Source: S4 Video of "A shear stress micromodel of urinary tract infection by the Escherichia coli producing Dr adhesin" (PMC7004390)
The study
The authors pass E. coli carrying Dr fimbriae (Dr+) through a parallel plate flow chamber over human T24 bladder cells or type IV collagen, and test how fluid shear stress affects bacterial adherence. Dr fimbriae bind the receptor DAF on T24 cells; chloramphenicol (Cm) competes for this binding.

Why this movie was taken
It belongs to the detachment tests with Cm. Dr+ bacteria first accumulate on a T24 layer in Cm-free medium at 0.01 pN/µm². Flow is then switched to medium with 2 mM Cm, and shear stress is raised stepwise from 0.06 up to 9.23 pN/µm², 180 s per step. Bacteria express GFP (green); exposure was set so that floating bacteria blur out and surface-bound ones appear as bright spots. Single panel, 10x fluorescence, one field of about 696 x 522 µm; scale bar 50 µm. Printed labels give the stage and shear stress. Playback is 30-fold accelerated; the first 3 min at 0.06 pN/µm² are omitted. No clock is printed.

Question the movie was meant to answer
What happens to bacteria already bound to T24 cells when flow containing Cm is increased?

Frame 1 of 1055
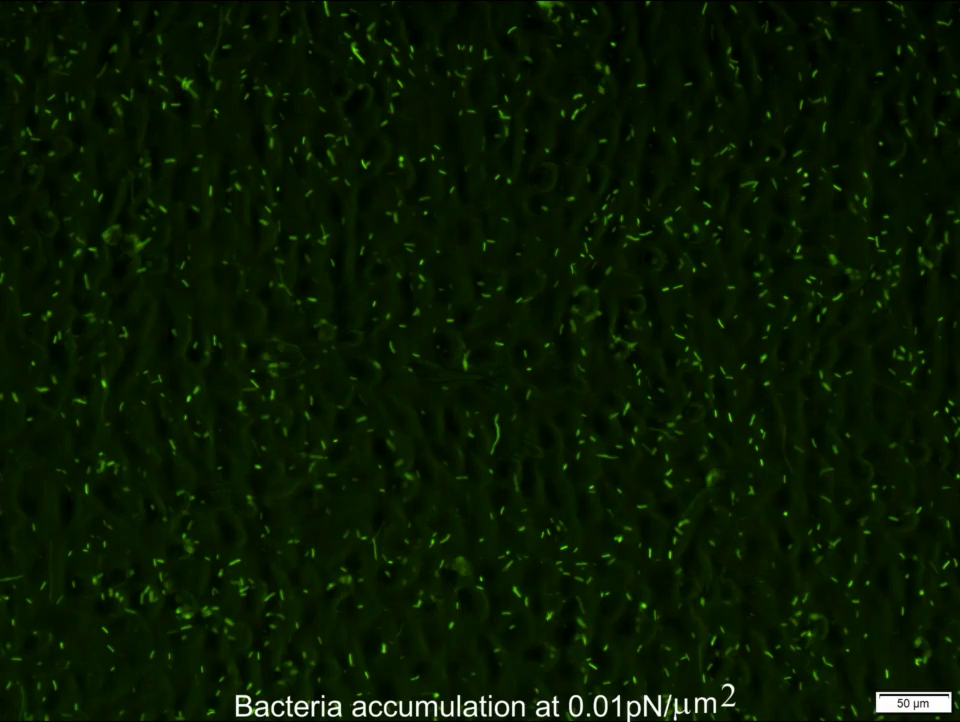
Dr+ E. coli have colonised a layer of T24 bladder epithelial cells, a flow-chamber model of uropathogens holding on against urine flow. From other work, Dr fimbriae are thin polymers of the DraE adhesin, and each subunit can bind DAF [PMC13608002], a membrane-anchored complement regulator on the host cell. One bacterium can therefore hold many weak, reversible bonds at once, so detachment requires most of them to be open together. Chloramphenicol also binds DraE and blocks its attachment to DAF, although structural work places the drug's pocket away from the main DAF-binding surface, so the block is probably indirect [PMC2685729]. Adding it should hinder broken bonds from re-forming, while rising shear increases the load on those that remain. The experiment asks whether bacteria already bound then stay, creep or wash off.

For now the medium is Cm-free and shear is only 0.01 pN/µm², probably a drag well below a piconewton per cell, so contacts can form and multiply. Hundreds of GFP-expressing rods are sharply defined, as expected for surface-held bacteria. They are scattered over the epithelium mostly singly, with small groups and an occasional elongated cell, perhaps one that failed to divide. The rods lie at many angles, with no obvious common alignment to flow. The T24 cells appear only as a faint continuous background with darker rounded areas, possibly nuclei. One frame cannot show how firmly any bacterium is anchored.

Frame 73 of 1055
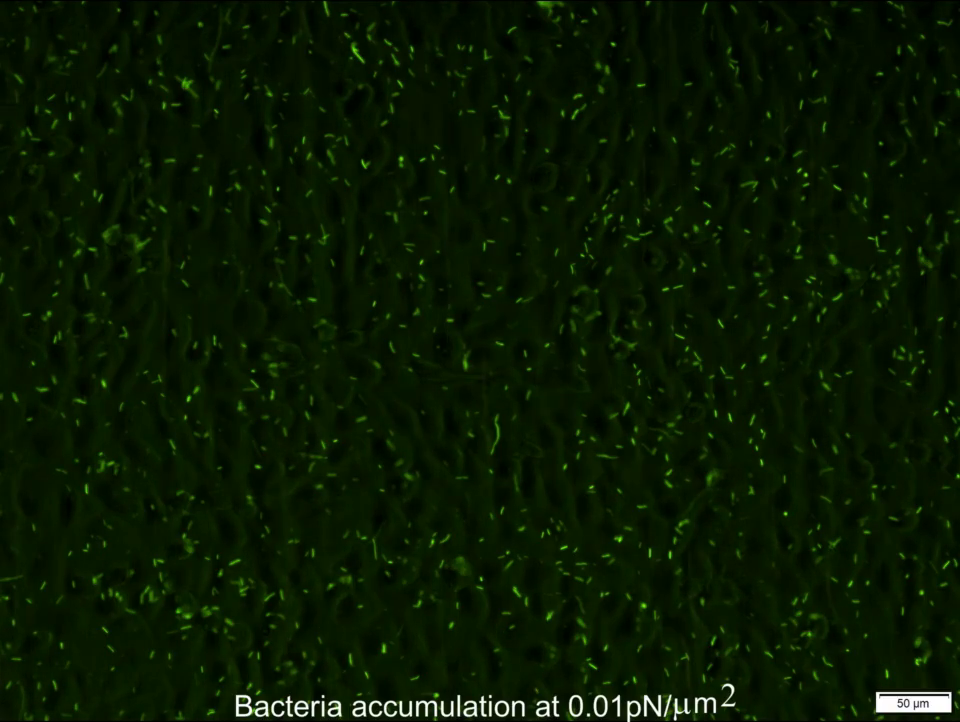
The bound Dr+ population is holding still, with no clear net gain or loss. The same single rods, small groups and elongated cells keep their places and angles on the T24 layer, with no consistent creep or rotation. Judged by the three-minute step schedule, this is about a minute and a half of real time. Persistence that long fits attachment through several Dr–DAF bonds, where an open bond can re-form while others hold. It does not prove it, because the drag is so low that few bonds, or other contacts, might suffice.

Faint streaks along one axis come and go, probably floating bacteria smeared by the flow, so some of the dim elongated background is not the T24 layer, as I had implied. The bound rods still point in many directions relative to that axis, suggesting that flow is not reorienting them. This is the baseline for the Cm and shear challenge.

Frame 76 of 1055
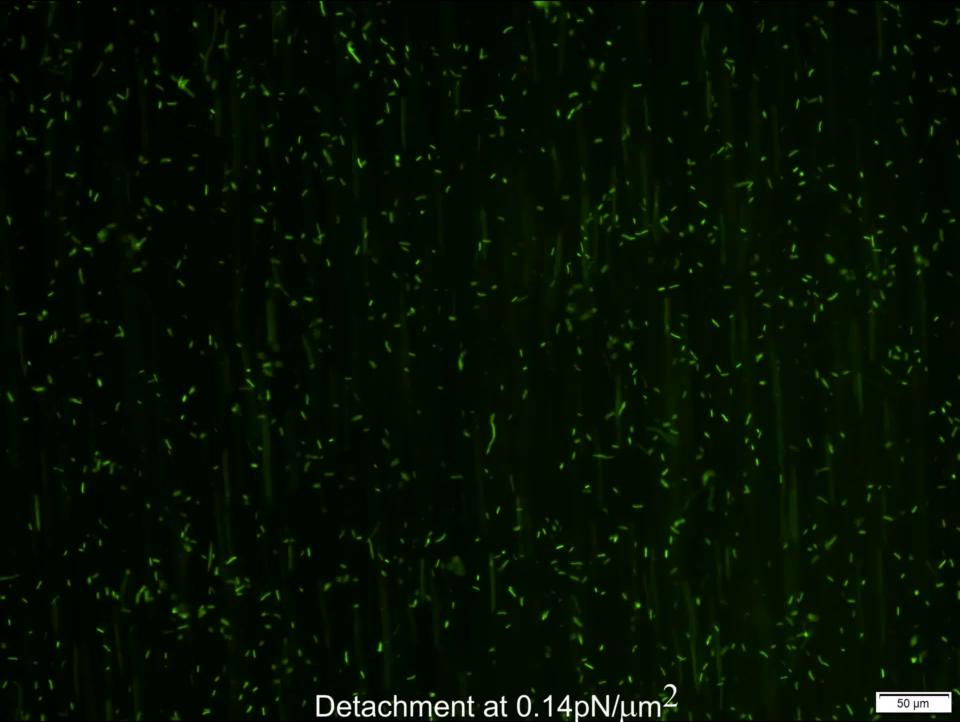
The Dr+ population has come through its first exposure to chloramphenicol and faster flow largely in place. The movie jumps over at least the three minutes at 0.06 pN/µm², yet most of the same rods, small groups and the long filament still sit where they did on the T24 layer, without clear alignment to flow. Shear is now 14 times the accumulation level, which I estimate puts drag on a cell at roughly a piconewton.

Cm blocks free DraE sites, but an established bond probably must open before Cm can prevent its re-formation. With many bonds per bacterium sharing a small load, anchorage could outlast this exposure. Deeply shielded contacts or non-DAF attachment could also explain it.

Long streaks parallel to flow are bacteria carried past during the exposure; whether they detached upstream or remain from the inoculum is unclear. The dimmer epithelial background may reflect fewer suspended bacteria after the medium switch, or altered image contrast, so it does not show T24 loss.

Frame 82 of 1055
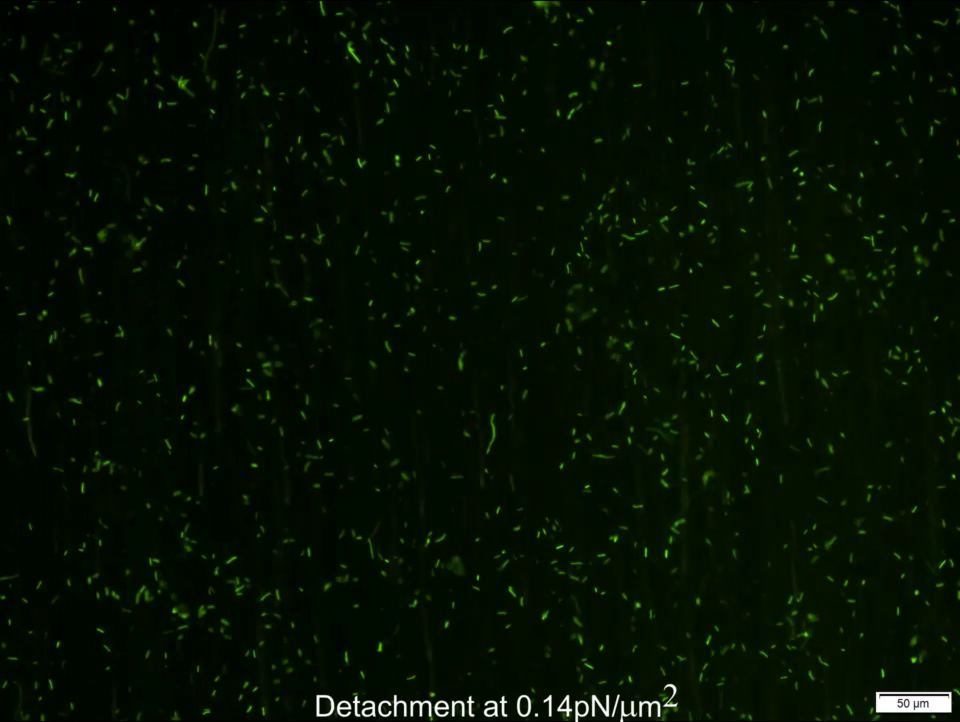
The bound Dr+ bacteria hold through the next few seconds at 0.14 pN/µm², while far fewer bacteria are visible drifting past. The same single rods, groups and filament keep their positions and angles on the T24 layer, so there is no clear loss, creep or swing toward the flow axis. This is too short to reveal slow unbinding, but it shows that the load does not peel cells off en masse.

The numerous streaks from moving bacteria fade abruptly to a few thin, faint ones. Incoming medium is probably flushing out leftover suspended cells, or faster flow is spreading each cell's light over a longer path until it nearly disappears. In either case, the streaks belong to the mobile population, and their fading is not detachment. If washout is the cause, fewer bacteria remain to land and mask losses, so later declines will report unbinding more directly.

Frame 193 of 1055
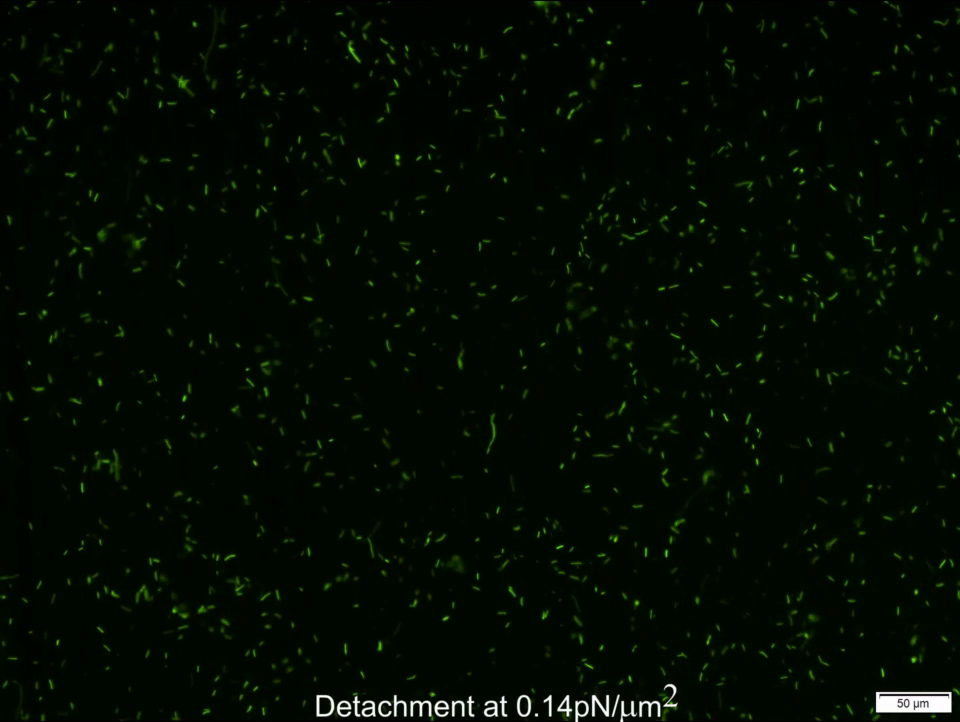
Bound Dr+ bacteria continue to resist 0.14 pN/µm² in chloramphenicol, with no obvious mass loss over what is probably about two minutes. Nearly all recognisable rods and groups, and the central filament, keep their places and angles on the T24 layer. There is no progressive creep or turning toward the flow, though a few single losses could be missed.

Cm has had time to reach many accessible DraE sites, so bonds that open should now re-form less often. Enough parallel bonds, slow bond opening or contacts outside DAF could still anchor a cell at this small load; the movie alone cannot separate these.

Streaks have almost vanished while bound rods remain, which favours washout of suspended bacteria. A few attachments may still change: a faint thread, probably a filamentous cell, appears early beside one group and then stays, and an elongated cell appears in another. Either could be a late arrival or a loosely held cell resettling.

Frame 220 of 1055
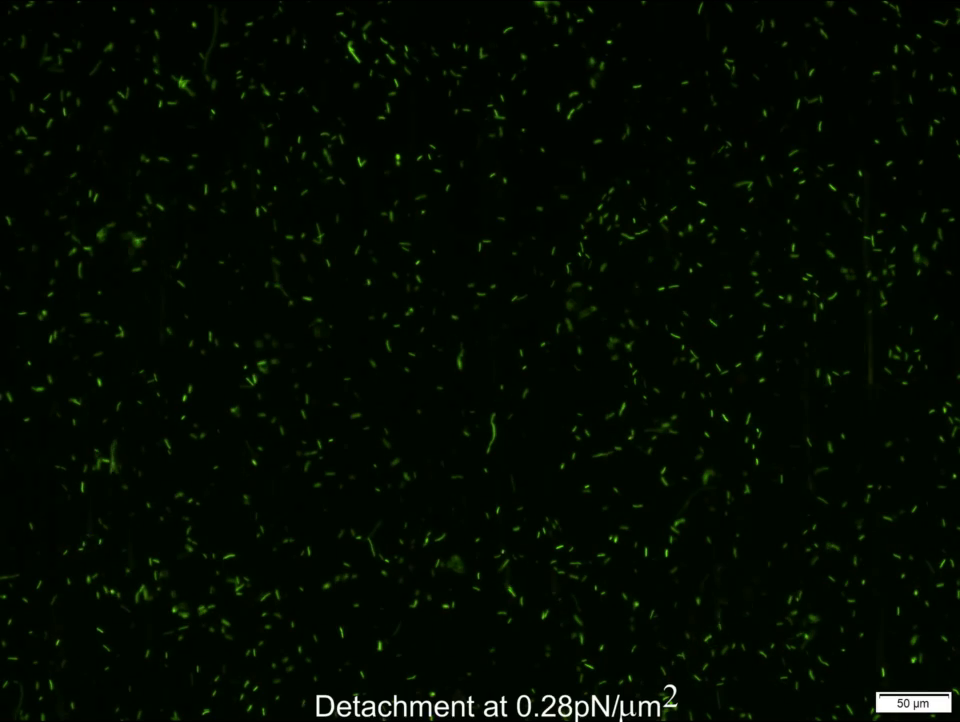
The Dr+ bacteria stay anchored to the end of the 0.14 pN/µm² step, and doubling shear to 0.28 brings no mass release. Nearly all rods and the central filament keep their places and angles. Drag per cell probably remains only a few piconewtons, little per bond if many Dr–DAF contacts share it, even with chloramphenicol hindering rebinding.

Weaker attachments do respond. In one group, the elongated cell that joined earlier sits unchanged until the step, then leans over and starts to slide along the flow axis while its neighbours stay. It was probably held by few bonds or only partly tethered, and a long body catches more drag. Near another group, a rod vanishes from its place and one appears about 10 µm away, downstream and to the side, most simply the same bacterium letting go and being caught again at once.

Flow-aligned streaks and a few compact, blurred bodies appear with the step. The bodies drift only several micrometres between views, all in one direction, which shows which way the flow runs. That is far slower than suspended cells should move at this shear, so flow probably dips briefly at the switch and lets passing bacteria register. They may have been dislodged upstream or flushed from dead spaces, and they do not demonstrate detachment here.

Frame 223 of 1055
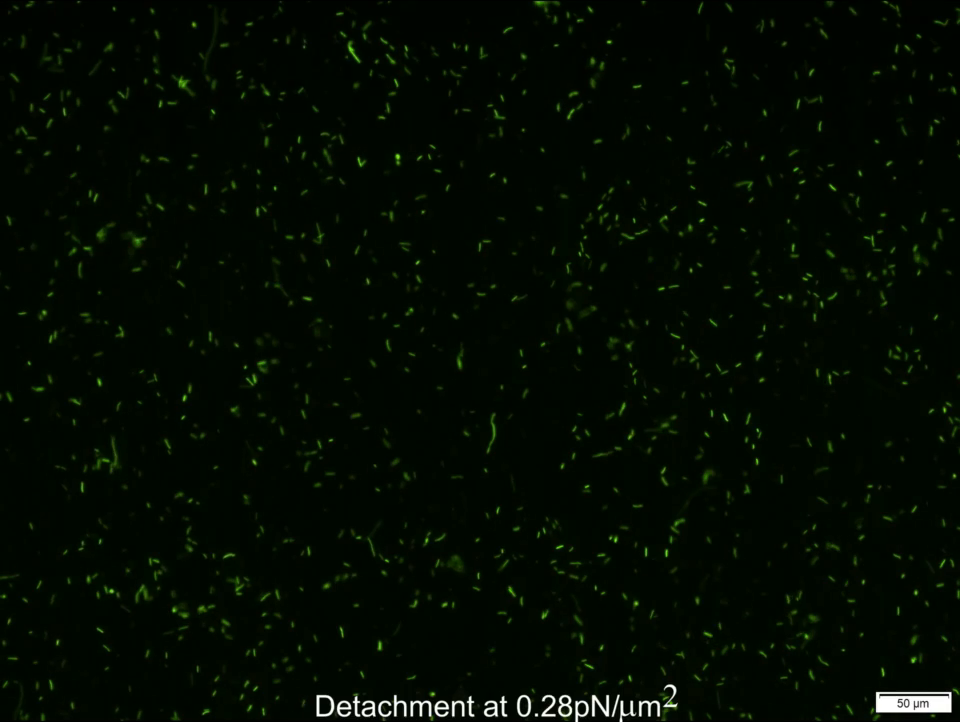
The bound Dr+ population is almost unchanged over the first few seconds after the step to 0.28 pN/µm². The rods, groups and central filament keep their places and angles on the T24 layer, with no clear departure. The exception is the elongated cell disturbed at the step: its body slides several micrometres farther downstream, so that it now points with the flow from its group. It is probably paying out along its length as contacts open one after another, with only its upstream end still held.

The compact drifting bodies and the flow-aligned streak to one side of the field are gone without leaving new bound rods in their path. That fits mobile bacteria carried off as flow picks up, and it neither adds to nor subtracts from the attached population. So doubling the load does not cause immediate release of most cells, but a few seconds cannot show whether chloramphenicol is slowly reducing bond numbers as individual Dr–DAF bonds open.

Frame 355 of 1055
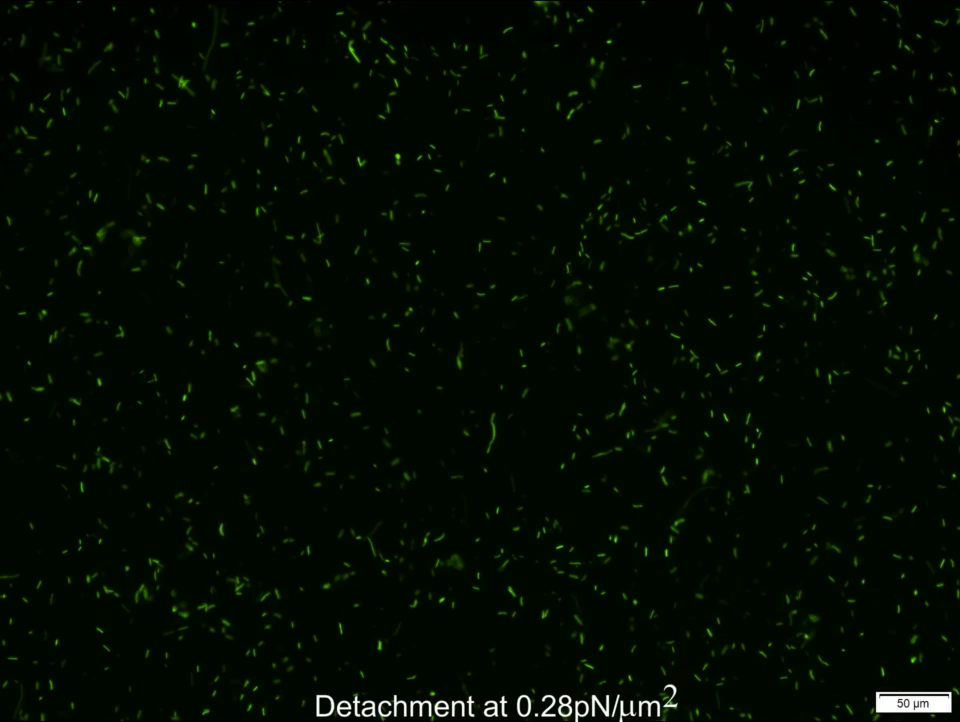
The Dr+ population still holds at 0.28 pN/µm² in chloramphenicol, but its weaker attachments now begin to fail. The elongated cell that was sliding from its group reaches farther downstream, thins out and is gone about half a minute after the step, while its groupmates stay. Its last contacts probably opened in turn, with rebinding too slow to rescue it.

A curved rod near another group shows a slower response. It first lies across the flow, then swings partway round, and later ends nearly parallel to the flow, having moved roughly 20 µm along that axis. The swing suggests that one part of the body lost its bonds while another stayed tethered. The slow travel that follows fits contacts opening and being replaced downstream, despite Cm hindering rebinding, although a stretching fimbrial or membrane tether could also contribute.

Most neighbours and the central filament stay fixed under the same nominal shear, with only about 3% of tracked bacteria lost over the step. Anchorage therefore probably varies from cell to cell, perhaps with bond number or local DAF density.

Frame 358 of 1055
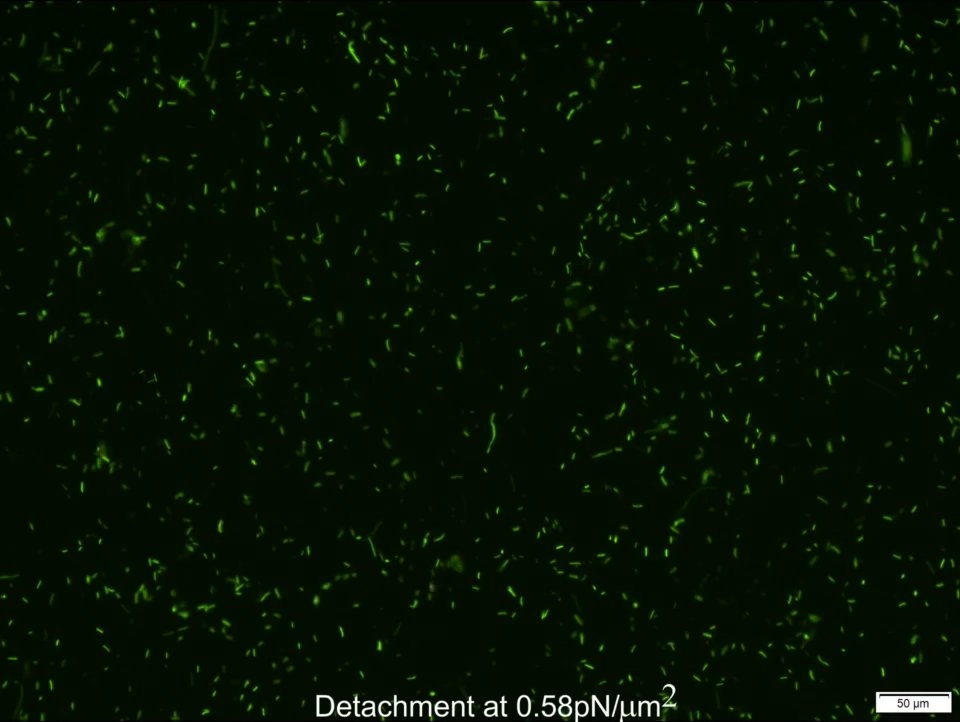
The anchored Dr+ bacteria take another doubling of load, to 0.58 pN/µm², without visible mass release over these first few seconds. Nearly all rods, the small groups and the central filament keep their places and angles on the T24 layer. By my earlier estimate, drag is now several piconewtons per cell, still small if many Dr–DAF bonds share it. Any loss through chloramphenicol-hindered rebinding would need longer to show.

What the step does bring is new material: a large, blurred elongated body, a bright rod-like cell and several softer patches appear among the residents. The large body and the bright cell stay put over the next frames, so they may be bacteria or small aggregates dislodged upstream and caught on the epithelium, with the blurred ones loosely tethered above it. If these frames repeat one camera exposure, they could instead be passing through. Either way, no resident clearly leaves to supply them, so they do not show detachment here.

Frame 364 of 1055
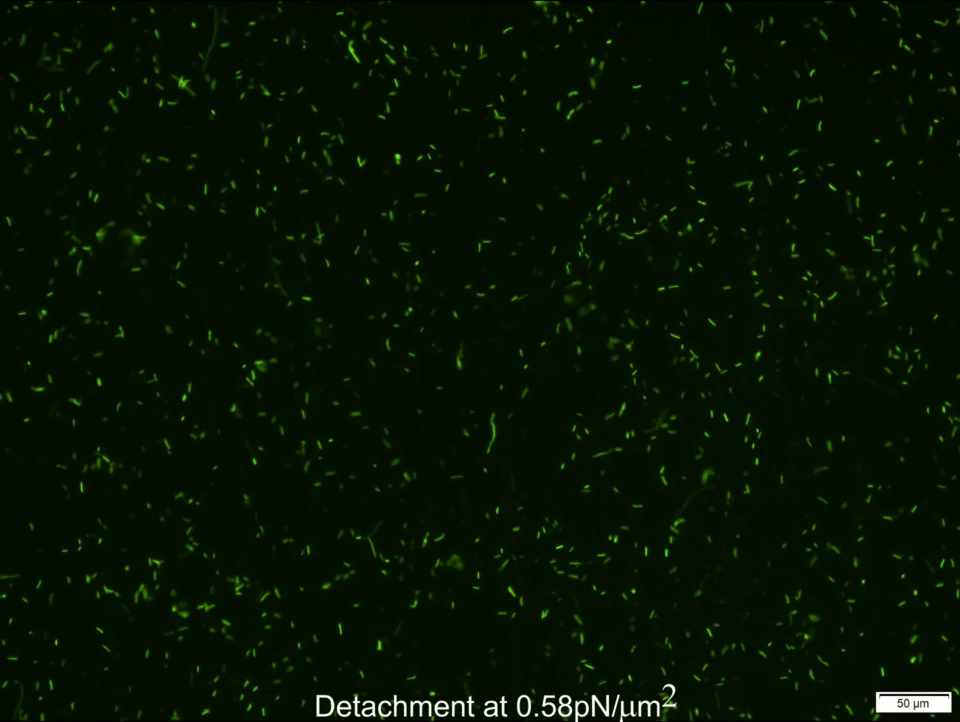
The bound Dr+ population stays anchored through the first seconds at 0.58 pN/µm², while the apparent newcomers prove to be mobile. The large blurred body shifts roughly 10 µm along the flow axis and the bright rod only a few micrometres. Both are then gone, along with several soft patches, leaving the resident rods, groups and central filament at their old places and angles.

This corrects my suggestion that the newcomers had been caught on the epithelium. Their drift was far slower than suspended cells should move at this shear. Flow was therefore probably slow briefly around the step, letting drifting bacteria register as compact bodies until full flow carried them off. The more defocused body moved further, as expected higher above the T24 layer where fluid runs faster. Brief, weak tethering is an alternative.

No clear loss of established residents accompanies this clearance. Losses caused by Cm-hindered Dr–DAF rebinding would probably take longer to emerge.

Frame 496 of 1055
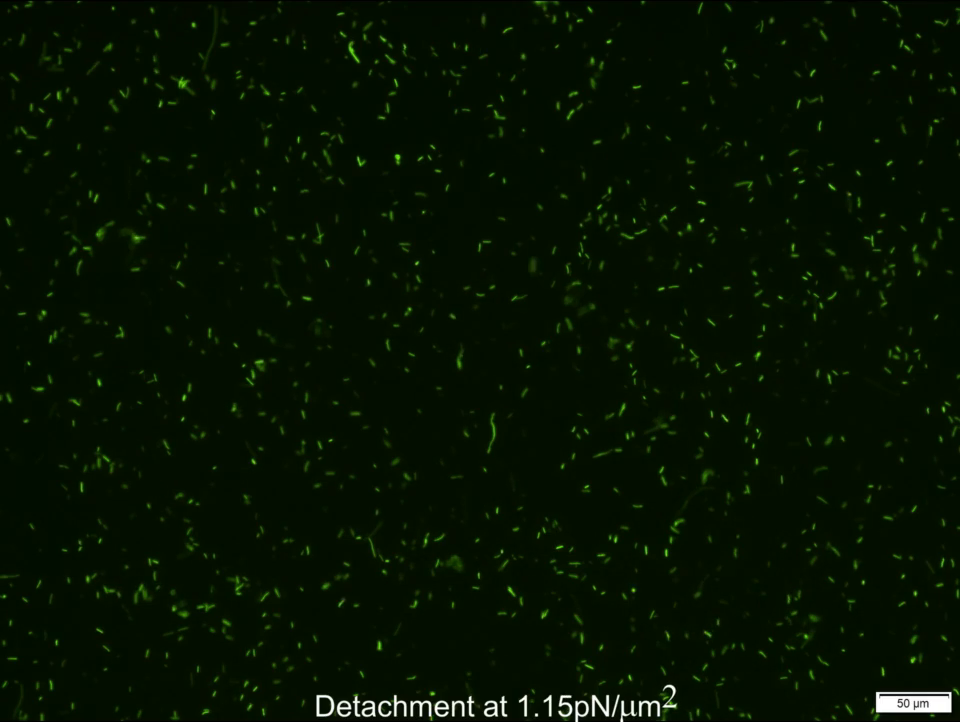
The Dr+ population withstands almost the full three-minute step at 0.58 pN/µm², and no mass release is visible as shear doubles again to 1.15. Only about 1% of tracked bacteria are lost, and nearly all recognisable rods, the small groups and the central filament keep their places and angles on the T24 layer. A few weakly held cells still rearrange: one rod jumps roughly 10 µm downstream and lodges beside another, one moves a little and turns from along the flow to a slanting position, and one lone rod leaves midway. Their contacts can evidently open and sometimes be replaced.

By the step schedule, chloramphenicol has been present for roughly twelve minutes, which makes slow drug access a weaker explanation for persistence. The remaining bonds probably open rarely at this load, or rebind despite competition because the tethers keep DraE close to DAF; non-DAF contacts remain possible. Drag has probably reached around ten piconewtons per cell.

A soft, defocused body appears above the filament only with the new step. As at the last step, it is probably a passing bacterium or aggregate rather than a newly bound cell, though one frame cannot settle that.

